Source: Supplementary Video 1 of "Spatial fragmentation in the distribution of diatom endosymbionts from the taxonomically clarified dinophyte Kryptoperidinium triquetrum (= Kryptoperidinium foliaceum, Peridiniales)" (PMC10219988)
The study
The authors isolated single-cell strains of this marine planktonic alga, which contains a diatom as endosymbiont, mostly from the German Baltic Sea, and examined their morphology, thecal plates and the DNA sequences of host and endosymbiont.

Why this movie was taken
It is part of the light-microscopy description of living cultured cells, both motile cells and non-motile coccoid division stages. Images are transmitted light in natural colour, without stain or fluorescent marker. According to the paper, chloroplasts give the cells an orange-brown colour, and the intense red body in the central sulcal area, just below the cingulum, is the eyespot. The file seems to be an edited series of clips and stills with fades; the opening frame has an image only in its right half. Scale bars are 20 µm in the first and last frames and of different lengths, so magnification changes. The strain is not stated for the video (probably W4-A6). No clock is printed; playback speed is unknown.

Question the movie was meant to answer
What do living cells look like, how do they move and distribute themselves under illumination, and what happens at the coccoid stages?

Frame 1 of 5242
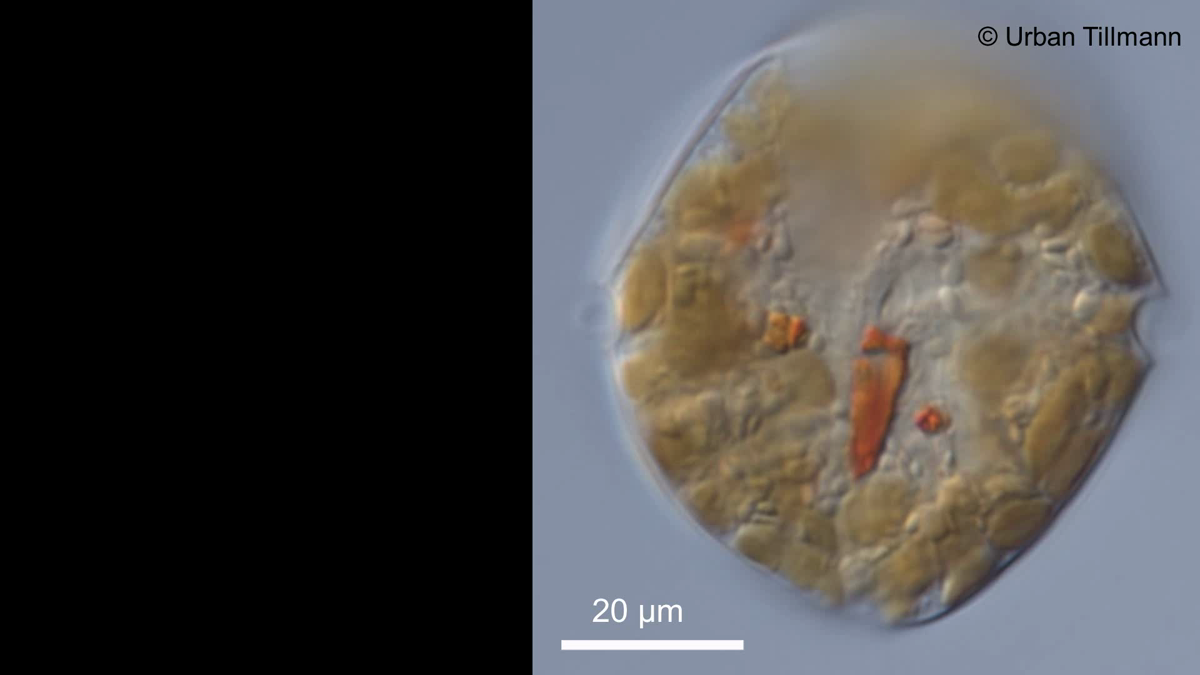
The system is a two-in-one cell: *Kryptoperidinium triquetrum*, an armoured dinophyte, houses a diatom that supplies its photosynthesis. In dinophytes with diatom endosymbionts, the diatom typically keeps its own nucleus, mitochondria and fucoxanthin-containing plastids, separated from the host cytoplasm by a membrane. The host contributes the cellulose theca and two flagella, one beating in the cingulum and one trailing from the sulcus. Its eyespot is thought to be a remnant of the ancestral peridinin plastid; packed with carotenoid, it probably shades or reflects light near the flagellar bases, helping the cell sense light direction. The movie will follow swimming, distribution under illumination and the coccoid stages.

Here the cell has the organisation of the motile form, though one frame cannot show swimming and no flagella are resolved. The theca outlines a complete cell, notched at one flank where the cingulum meets the edge. Numerous orange-brown chloroplasts pack the periphery, leaving paler, granular cytoplasm at the centre, where the wedge-shaped red eyespot lies in the sulcal area. Smaller red bodies nearby are probably separate carotenoid deposits or eyespot fragments. The scale bar makes the cell about 60 µm across and its eyespot about 16 µm long. Flattening under the coverslip could widen the cell but would hardly enlarge its organelles, so either this is a very large cell or the bar reads too long. Neither nucleus can be identified confidently.

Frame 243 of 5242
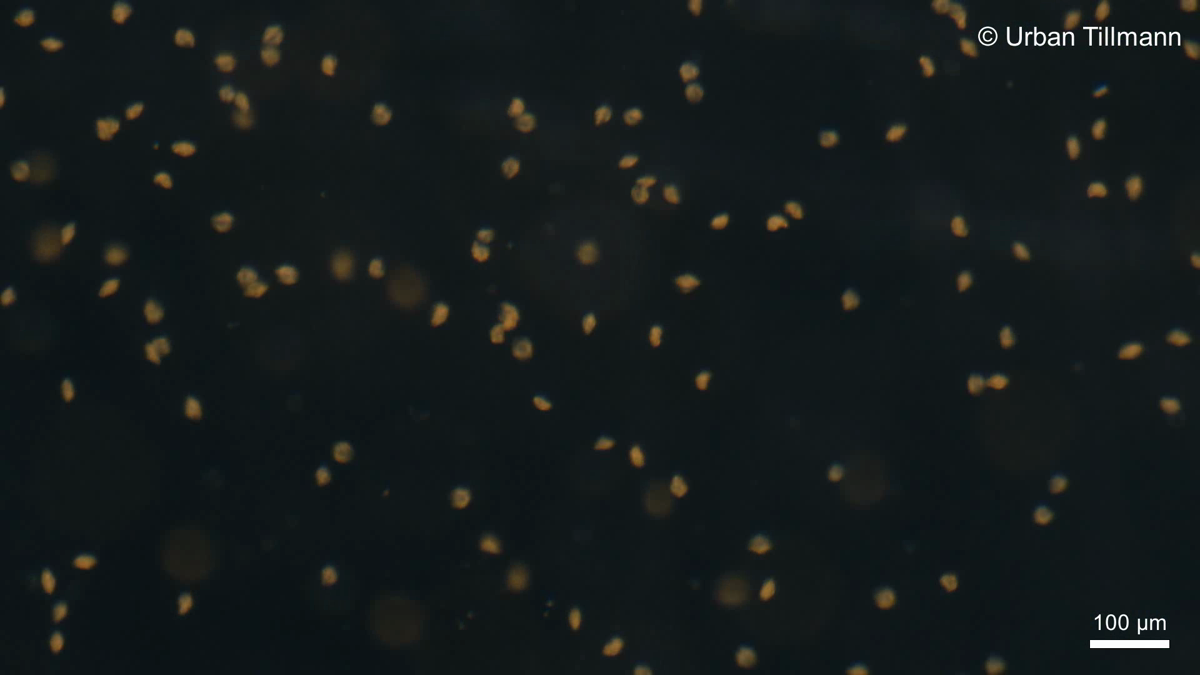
The culture, now named on screen as strain W4-A6, is spread very unevenly through its water. The view first passes a few scattered cells, then a blurred crowd, and settles on a layer holding roughly a hundred. Because the crowd is present as blurred discs before it sharpens, I read this as an existing accumulation coming into focus, not cells migrating there. Swimming toward or away from light could build such a layer, but so could settling or swimming against gravity; the light direction is not shown.

Within the layer, cells keep changing arrangement and lie at all angles. This fits active swimming, though stage movement may contribute. Their profiles range from broad and rounded to narrow and lens-like, as expected of a flattened theca seen face-on or edge-on. Most are about 23–29 µm long, less than half the opening cell, which was therefore compressed, unusually large or given a wrong scale bar. Close neighbours need not be dividing pairs.

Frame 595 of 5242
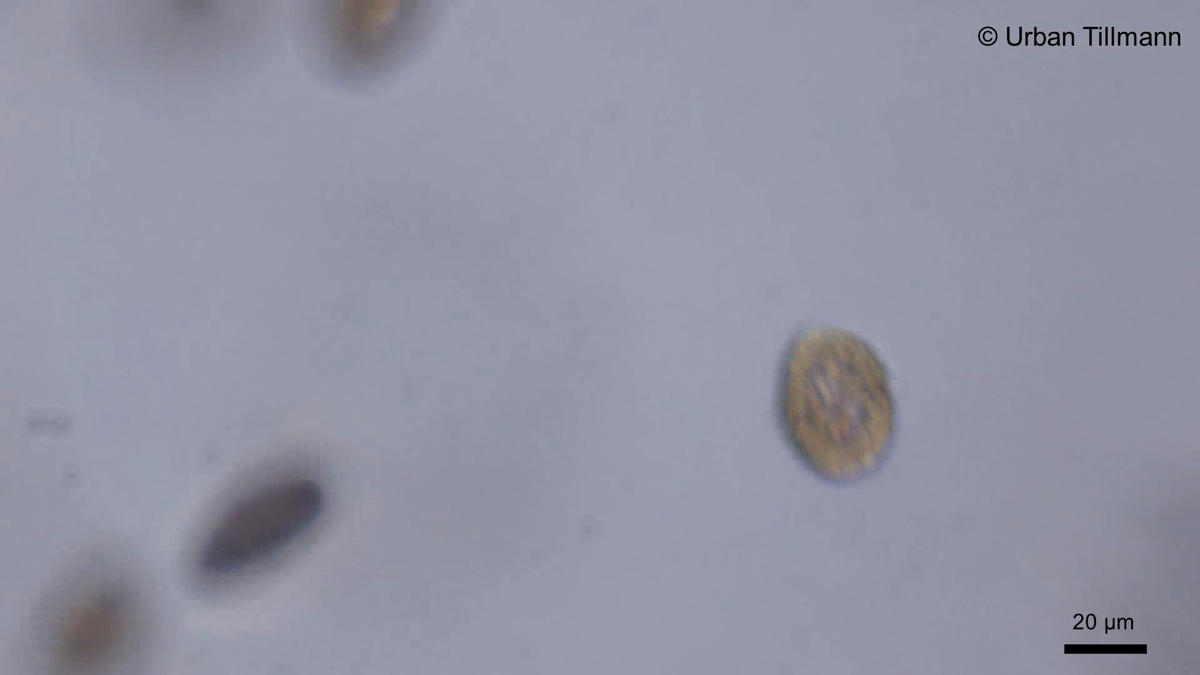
The motile cells turn over rapidly through the water. Neighbours are completely rearranged within each magnification, while specks on the optics stay put, and individuals lie sharp or blurred at different depths. This supports the earlier reading of active swimming, driven by the cingular and sulcal flagella, although neither flagellum is resolved and drift cannot be excluded because no cell can be followed reliably.

The closer views confirm dorsoventral flattening. A cell seen nearly face-on is about 26 by 37 µm, whereas its neighbour, probably edge-on, is only about 13 µm thick. The edge-on cell looks darker, probably because light crosses more stacked plastids, though it is also out of focus. Face-on, the endosymbiont's elongated chloroplasts line the cell around a paler centre; a faint reddish patch there may be the eyespot.

Cells are mostly about 31–44 µm long in both bright-field magnifications, longer than in the dark overview. Differences in contrast or in the clips' scale bars are a likelier cause than growth; either way the 60 µm opening cell remains exceptional. Neither division nor a coccoid stage is evident.

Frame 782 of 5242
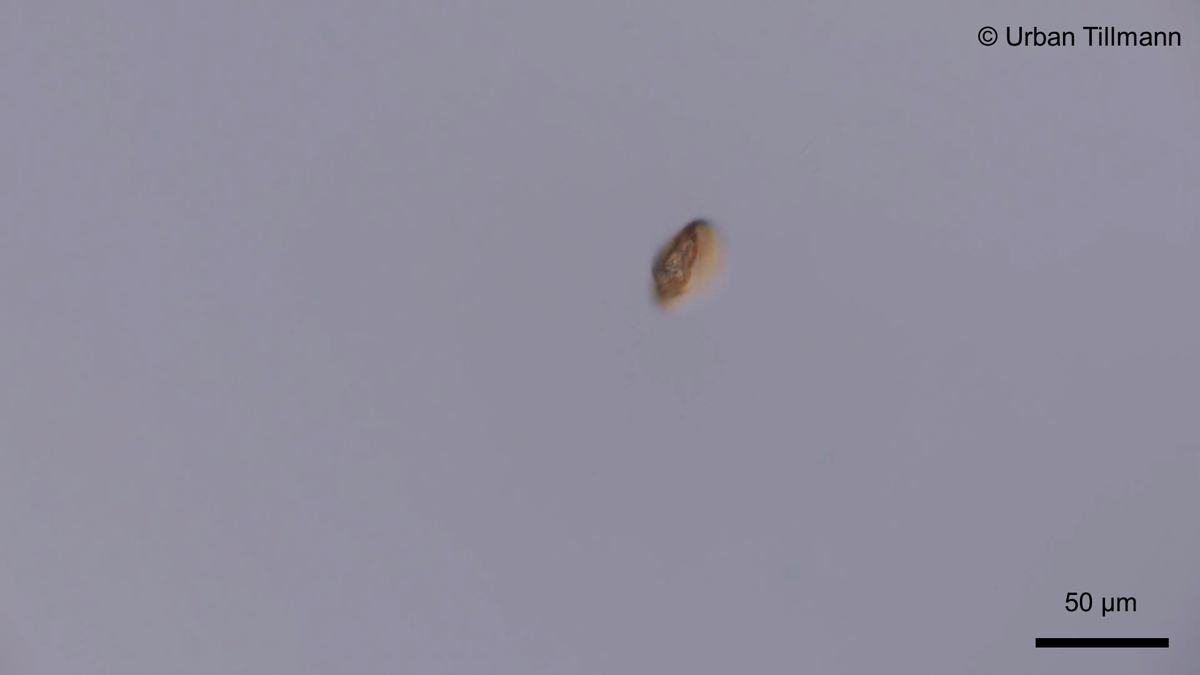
A solitary motile cell, probably the same individual throughout, swims and turns in three dimensions. Its path adds up to at least 500 µm within a region about 190 µm wide; it reverses direction more than once, then stays almost in place while going from blurred to sharp before moving off again. With no fixed landmark, stage movement may add to its path, but it cannot explain the turning: the cell shows a broad face about 35 µm across, with red eyespot and pale centre, and now a narrow, tilted profile about 18 µm thick with one flank out of focus. This strengthens the cases for active swimming and a flattened theca.

In dinophytes generally, the cingular flagellum spins the cell while the sulcal one helps push and steer, giving a helical path. Such turning probably sweeps the eyespot through the light, letting the cell compare intensity by direction. These irregular turns show no consistent heading, so they are not evidence of phototaxis.

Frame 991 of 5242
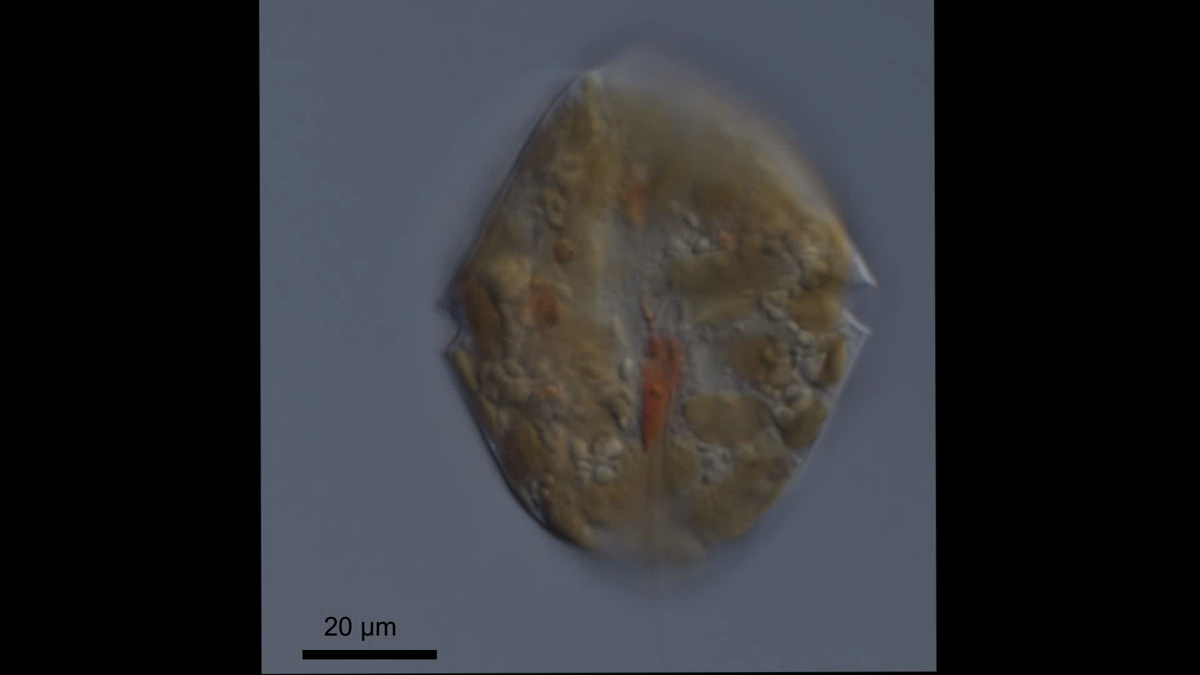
The motile cell stops travelling while keeping its swimming apparatus. After one last turn that brings its broad, eyespot-bearing face into view, the closer clip shows a cell, perhaps a different one, held nearly in place. A fine thread now trails behind its posterior end and recurs in the closest view: the sulcal flagellum, resolved for the first time. The cell may be resting or held by the coverslip; no beat can be read. Its outline and granules sharpen and blur in turn, which is refocusing, not internal movement.

Ventral organisation is clear: a conical epitheca, cingular notches on both flanks, and the elongated eyespot in the sulcus near where the flagella emerge. Clustered pale granules among the plastids are probably reserves.

By their bars the clip cell is about 42 by 36 µm and the closest view about 75 by 64 µm, with nearly identical proportions. The eyespot doubles as well, from about 10 to 20 µm, and single plastids would be about 10 µm long. Compression should not enlarge every part alike, so a bar reading about twice too long is likelier than a giant cell; the true size would then be about 38 by 32 µm.

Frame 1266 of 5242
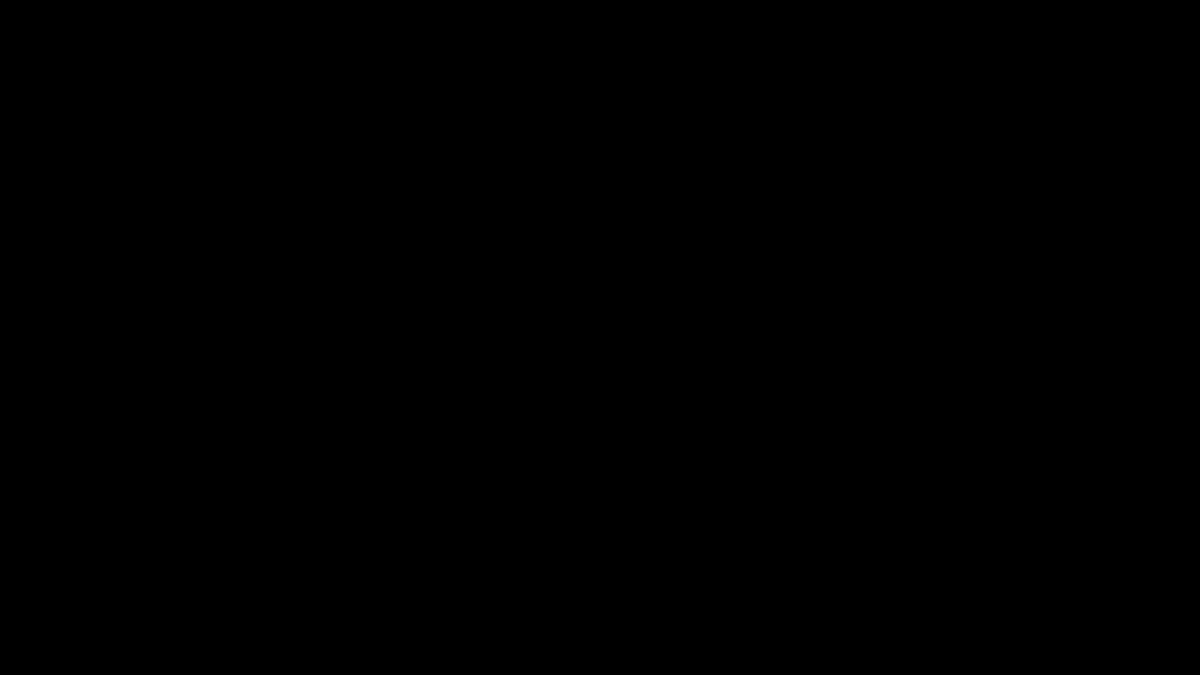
The motile cell's flattened, asymmetrical body is now shown from two sides, with no sign of a change toward the coccoid stage. In face view the cell holds its position while focus passes from one flank to the ventral sulcus and eyespot: a focal series. That flank is sharp when the eyespot is blurred, so the ventral face is hollowed or the cell is tilted.

Next comes a cell seen obliquely from the side, the same one turned or another. It is about 0.6 times as wide as the face view. Surface plastids give way to a deeper eyespot and the cingulum of the far flank, and the same views then return in reverse order, so this is mostly refocusing, not turning. The sulcal flagellum leaves obliquely near the posterior end, but no beat is readable.

Plastids crowd the periphery, probably maximising the endosymbiont's light capture. The doubtful bar persists, so proportions are safer than micrometres. Just before the clip ends the cell stands shifted sideways and tilted, so it has probably begun to move again.

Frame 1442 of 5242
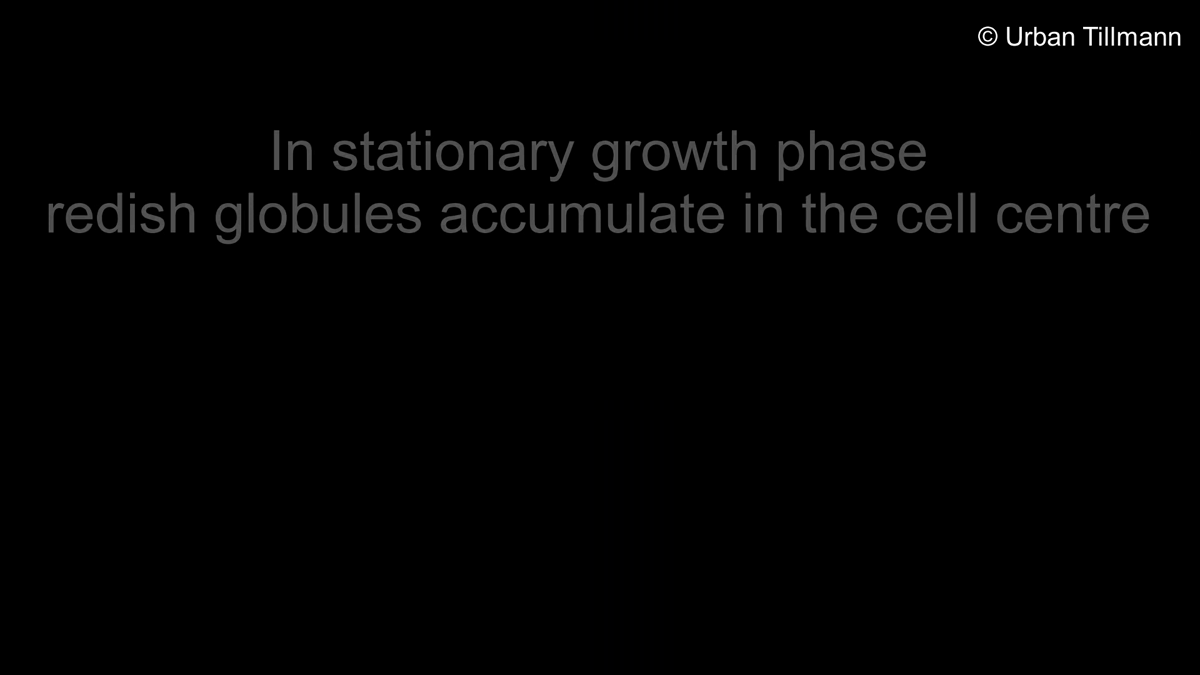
The strain keeps motile cells of very different sizes, each with the full two-partner layout. If both panels share the single scale bar, the large cell is about 73 by 62 µm and the small one about 32 by 29 µm, roughly tenfold in volume if their shapes match. These are separate individuals, not growth. The ratio is safer than the micrometres: the bar again gives single plastids about 10–12 µm long and the large eyespot nearly 20 µm, twice the eyespot in the earlier clip. If it reads twofold too long, the cells are about 37 by 31 and 16 by 15 µm, and the large one is of ordinary size.

The small cell has an eyespot about half as long and only a few discrete plastids, each as large as those crowding the big cell. Endosymbiont content therefore seems to scale with the host through plastid number, not plastid size. Small cells may be recent division products or gametes, and large ones pre-division cells or zygotes; neither is shown.

Refocusing explains the changes within both cells. In the large one, the cingulum ends in a hooked rim at the sulcus, with the eyespot at another depth. The next caption announces reddish globules accumulating in stationary phase, not yet shown.

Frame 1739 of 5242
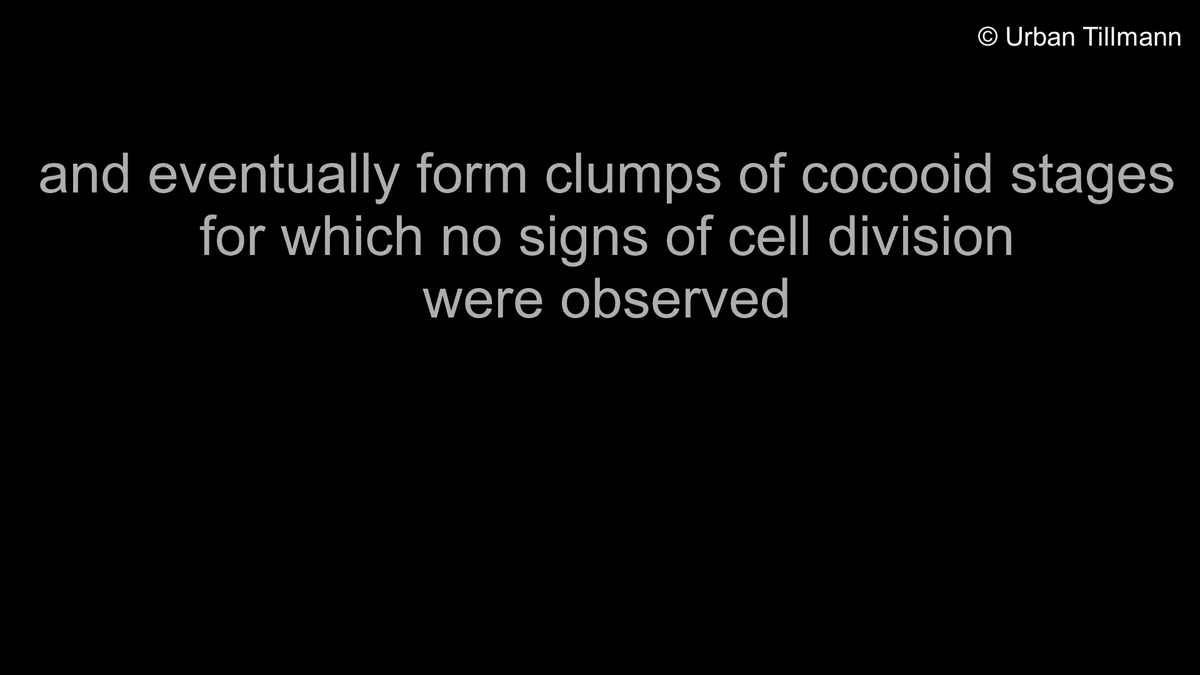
According to the captions, cells accumulate reddish globules in stationary phase and eventually form clumps of coccoid stages without observed division; the clumps are not yet shown. This cell, about 40 by 33 µm, holds the load while keeping its motile architecture: cingular notches, sulcus and conical epitheca remain. As focus passes from the ventral sulcus into the cell, rounded globules, mostly 2–4 µm across, form a ring around a paler centre. They come into view through focusing, not synthesis, and differ from the browner plastids outside them.

The globules are probably carotenoid-rich lipid droplets. In many algae, nutrient shortage slows division while carbon fixation continues, and the surplus goes into lipid; carotenoids may also protect against excess light. Host or endosymbiont origin cannot be told here. This favours my reading of the opening cell's small red bodies as carotenoid deposits. Non-dividing coccoid cells could be resting stages, so coccoid form alone need not mean division.

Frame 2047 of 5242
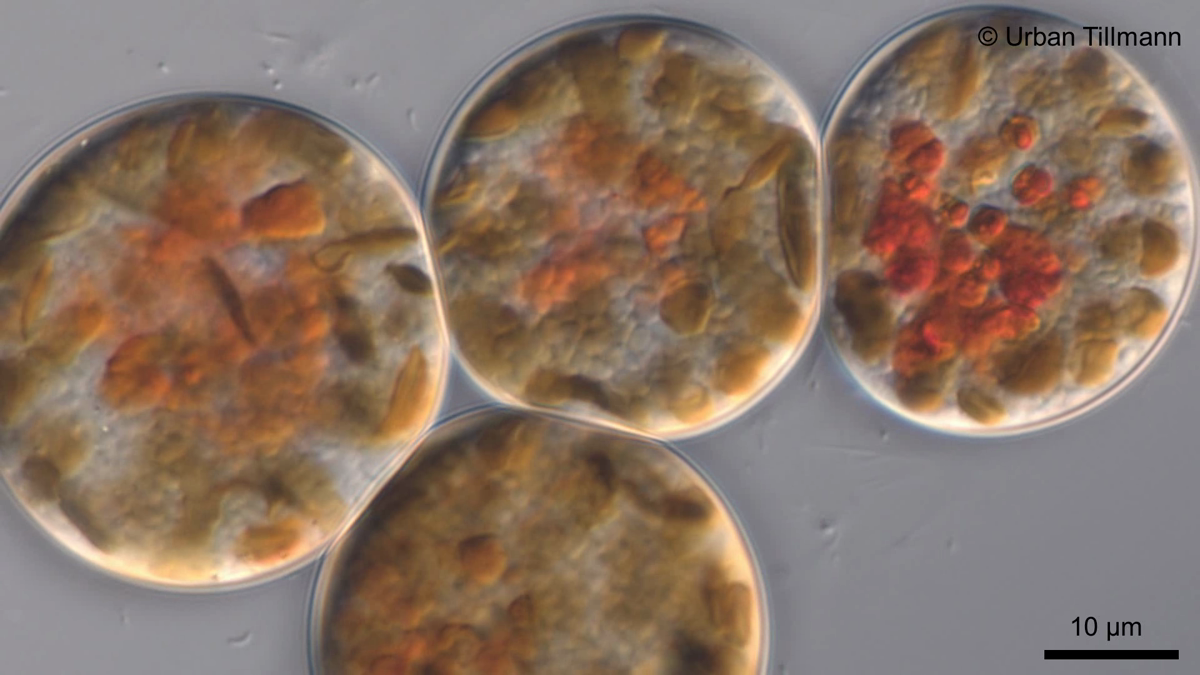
The strain's stationary-phase cells have abandoned the motile form and sit as clumped coccoid stages. About twenty cells, roughly 23–34 µm across, are rounded and without a visible cingulum, sulcus or flagella, and they hold their positions. Fine particles fill the gaps, so shed mucilage, probably with bacteria, may hold the clump together. In the closer group of four, smooth thin walls meet along slightly flattened contacts.

Each cell keeps its endosymbiont's plastids around the periphery, while reddish globules gather centrally. The clusters sharpen one cell after another as focus moves, so this is depth, not accumulation. Pale granules pack the cytoplasm too, probably starch. No distinct eyespot stands out, though the globules could hide it.

No furrow or paired daughters appear within any wall, matching the caption. Loaded with reserves and no longer swimming, these cells are plausibly resting stages waiting out nutrient shortage, but the transformation itself and any later germination are not shown.

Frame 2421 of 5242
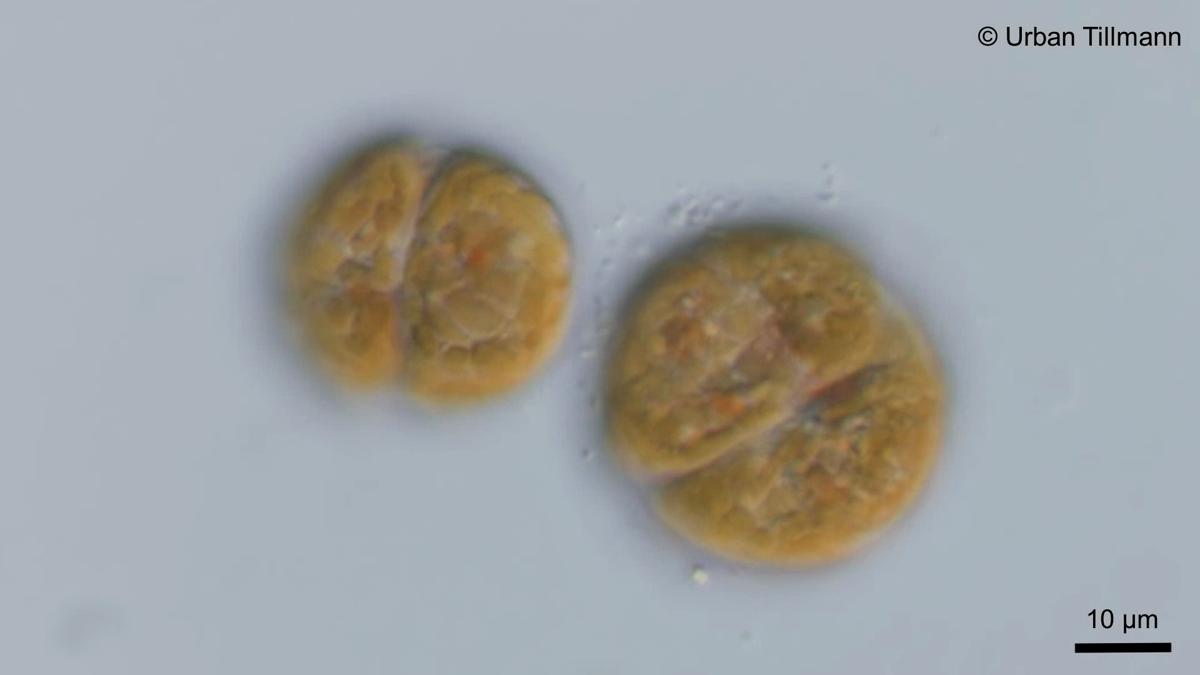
The strain also divides as coccoid stages: a caption says so, and the cells now show cleavage, unlike the red-laden stationary clump. About a hundred rounded cells, mostly 35–40 µm across, lie in a loose, immobile aggregate. Small, pale cells change place at its edge, probably swimmers passing through. Empty, transparent envelopes among and beside the cells are probably walls left by escaped daughters, though no hatching is shown.

The closest pair, about 29 and 35 µm across, are cut by deep clefts. Fainter secondary notches suggest a second division toward four daughters, but focus leaves the count uncertain. These are different cells at different stages, so cleavage itself has not been watched.

Plastids fill every visible portion, so both partners are probably being inherited. In dinophytes with this kind of endosymbiont, the diatom is tied to the host cell cycle, but its nucleus divides without a spindle, into unequal halves [PMC2096628]. The small reddish spots could be new eyespots or leftover globules.

